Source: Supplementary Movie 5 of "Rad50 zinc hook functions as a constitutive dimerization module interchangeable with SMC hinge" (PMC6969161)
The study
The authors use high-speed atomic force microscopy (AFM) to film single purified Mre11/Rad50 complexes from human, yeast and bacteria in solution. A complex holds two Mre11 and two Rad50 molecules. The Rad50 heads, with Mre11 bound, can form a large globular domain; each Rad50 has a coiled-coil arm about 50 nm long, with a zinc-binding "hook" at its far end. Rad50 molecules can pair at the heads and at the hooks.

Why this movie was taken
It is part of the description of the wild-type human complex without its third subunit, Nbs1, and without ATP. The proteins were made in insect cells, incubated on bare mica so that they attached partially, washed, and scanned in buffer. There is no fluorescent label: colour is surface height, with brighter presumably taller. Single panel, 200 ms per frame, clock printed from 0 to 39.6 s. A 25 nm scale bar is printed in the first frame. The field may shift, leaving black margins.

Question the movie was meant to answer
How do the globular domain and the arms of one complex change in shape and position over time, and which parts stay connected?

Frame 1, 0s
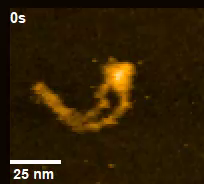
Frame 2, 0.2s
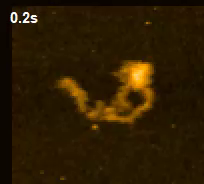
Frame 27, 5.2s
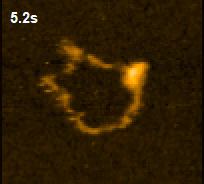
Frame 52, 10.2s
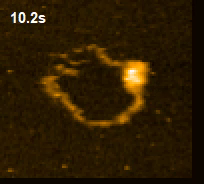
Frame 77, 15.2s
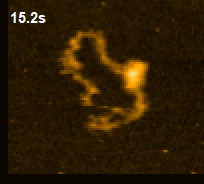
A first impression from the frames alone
Stepwise, apparently one-way loss of arm pairing while heads and hooks stay together. Frames show a paired distal rod at 0 s, partial opening and re-pairing (1 to 3.4 s), a peeled, curled inner arm at 4.4 s, then a ring from about 5.4 s to the end with no return to a rod. Inference: many weak lateral contacts along the coils can re-zip while the arms stay in register. Once the mobile arm crosses to the far side of the opening, the molecule is trapped. This would make rod and ring two basins separated by a geometric or surface barrier. One molecule and one transition cannot separate this from mica trapping or tip force.

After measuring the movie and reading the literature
One arm of a protein ring flips over
In one filmed human Mre11/Rad50 molecule, one of the two long arms lay beside its partner for about 4 seconds, then moved to the other side of the line joining head and hook end and stayed there for 34 seconds, but another filmed molecule opens and re-pairs its arms repeatedly, so the loss of pairing is not generally one-way.

Human Mre11/Rad50 has two long Rad50 arms joined at the heads (the bright globule) and at the zinc hook. The first reader saw the arms paired at the start, peeling apart and never pairing again, and inferred two basins with a barrier.

What was not tested comes first. There is one molecule and one switch; tip force, surface and the hook's exact position cannot be checked here. Any mechanism is therefore inference.

The switch itself is seen. In frames 1-22 few arm pixels lie above the line from globule to hook end (median 3%); from frame 28 about half do (median 49%), through frame 199, whichever of four lines is used. A gap-tolerant loop width passes 15 nm in 0 of 22 early frames and 69% of later ones. The head-hook distance (41.6 and 41.3 nm) and lower-arm path (70.7 and 70.1 nm) hardly change. Mainly one arm changed sides. But the hook end shifts about 3 nm and becomes looser, and arm signal falls 25% during frames 22-27 before recovering, as if the arm left the surface or outran the scan.

Two parts of the description need correcting. It is not stepwise: the arms part and re-pair within the first 3.4 s, then jump once. And 'one-way' is not established: no rod returns here, but one early switch has p = 0.11 under equal forward and back rates. In Movie 6, the same protein without ATP, the loop narrows again after opening 5 times in 19 s by a two-frame rule. Fig. 2d shows arm-parallel, ring and arm-parallel again within 5.9 s, with ATP and looser attachment. The reader's own refutation of a general one-way rule, frequent returns in similar molecules, is met by these two molecules.

The best explanation is that a flexible arm lifted and re-landed bowed the other way, then was partly held by adsorption. The reader's 'crosses to the far side and is trapped' is close to this; zipper contacts are untested. Against a simple pinned-ends picture, the two paths are unequal (70 and 54 nm) and the upper elbow is mobile. Tip force fits the signal loss equally well. Globule shape changes little, apart from a 4-degree turn of doubtful meaning.

The paper prints both end states, which I match by eye to this movie, drawing the arm as turned over and citing weak adsorption; a reviewer suggested buckling. Left as new are the timing and persistence of one flip. Condensin shows comparable shape changes by the same method, and ring-rod transitions with DNA and ATP are proposed for human MRN. This is a clear example of known arm flexibility; interest is low.

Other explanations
(1) Intrinsic one-way loss of lateral arm contacts. For: pairing lost once. Against: Movie 6 returns 5 times by the stricter count; Fig. 2d lower row goes arm-parallel, ring, arm-parallel within 5.9 s, with ATP and looser attachment. About 0.08.
(2) Mica trapping alone. For: upper vertex is an occupancy hot spot. Against: it moves 5.5 nm per frame; stronger fixation on APTES-mica gave paired arms, not rings, though that is MRN on another surface (Supplementary Fig. 2a). About 0.14.
(3) Tip force moving the arm. For: streaks and signal loss in frames 22-27 fit this as well as a thermal flip. Against: nothing specific; force is not given in the Methods passages read. Not testable here. About 0.12.
(4) Head rearrangement spreading the arms, the authors' general view. Now measured: globule area (365 to 380 px, p = 0.08), elongation (p = 0.20) and peak (p = 0.10) do not clearly change; orientation turns 4 degrees (-15.5 to -11.3, p = 0.015 uncorrected, frames treated as independent, arm root may contribute). Weak support at most. About 0.09.
(5) Pure imaging artefact: persistence over 172 frames argues against it. About 0.02.

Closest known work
Nearest: PMC6969161 (source, opened). Same molecule; prints both end states and, for another molecule, reversible arm-parallel/ring exchange. Left as new: only the timing of one flip, its 34 s persistence and the transient signal loss. 
PMC4785793 (opened at passages): high-speed AFM of condensin Smc2-Smc4; repeated switching among O, V, B and P shapes. Same method and related fold; differs in that juxtaposed rods were never seen in liquid. 
PMC12446458 (opened at passages): human MRN cryo-EM; proposes ATP-dependent ring-rod transitions gating DNA ends and cites AFM rods on DNA. Same two shapes; differs in needing nucleotide and DNA, absent here. 
PMC8279761 (search abstract only): cohesin coiled coils zip up and fold at an elbow. 
Earlier Rad50 AFM work on arm flexibility and DNA-induced parallel arms is known only through citations in these papers; not opened.

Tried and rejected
Enclosed-hole area in the main movie: scan-line breaks open the loop, so it reads zero in most obvious rings; area and hull traces there carry mask noise. The hole measure on Movie 6 gave 15 openings and closings, inflated by broken loops; replaced by a gap-tolerant width, giving 5 returns by the two-frame rule. That rule's thresholds (16 and 11 px) were chosen by me, and some narrow frames are blurred. My earlier claims that the ends 'stay put' and that signal is conserved throughout were too strong and are withdrawn: the tip shifts about 3 nm and signal dips 25% during the switch. General irreversible unzipping was rejected.

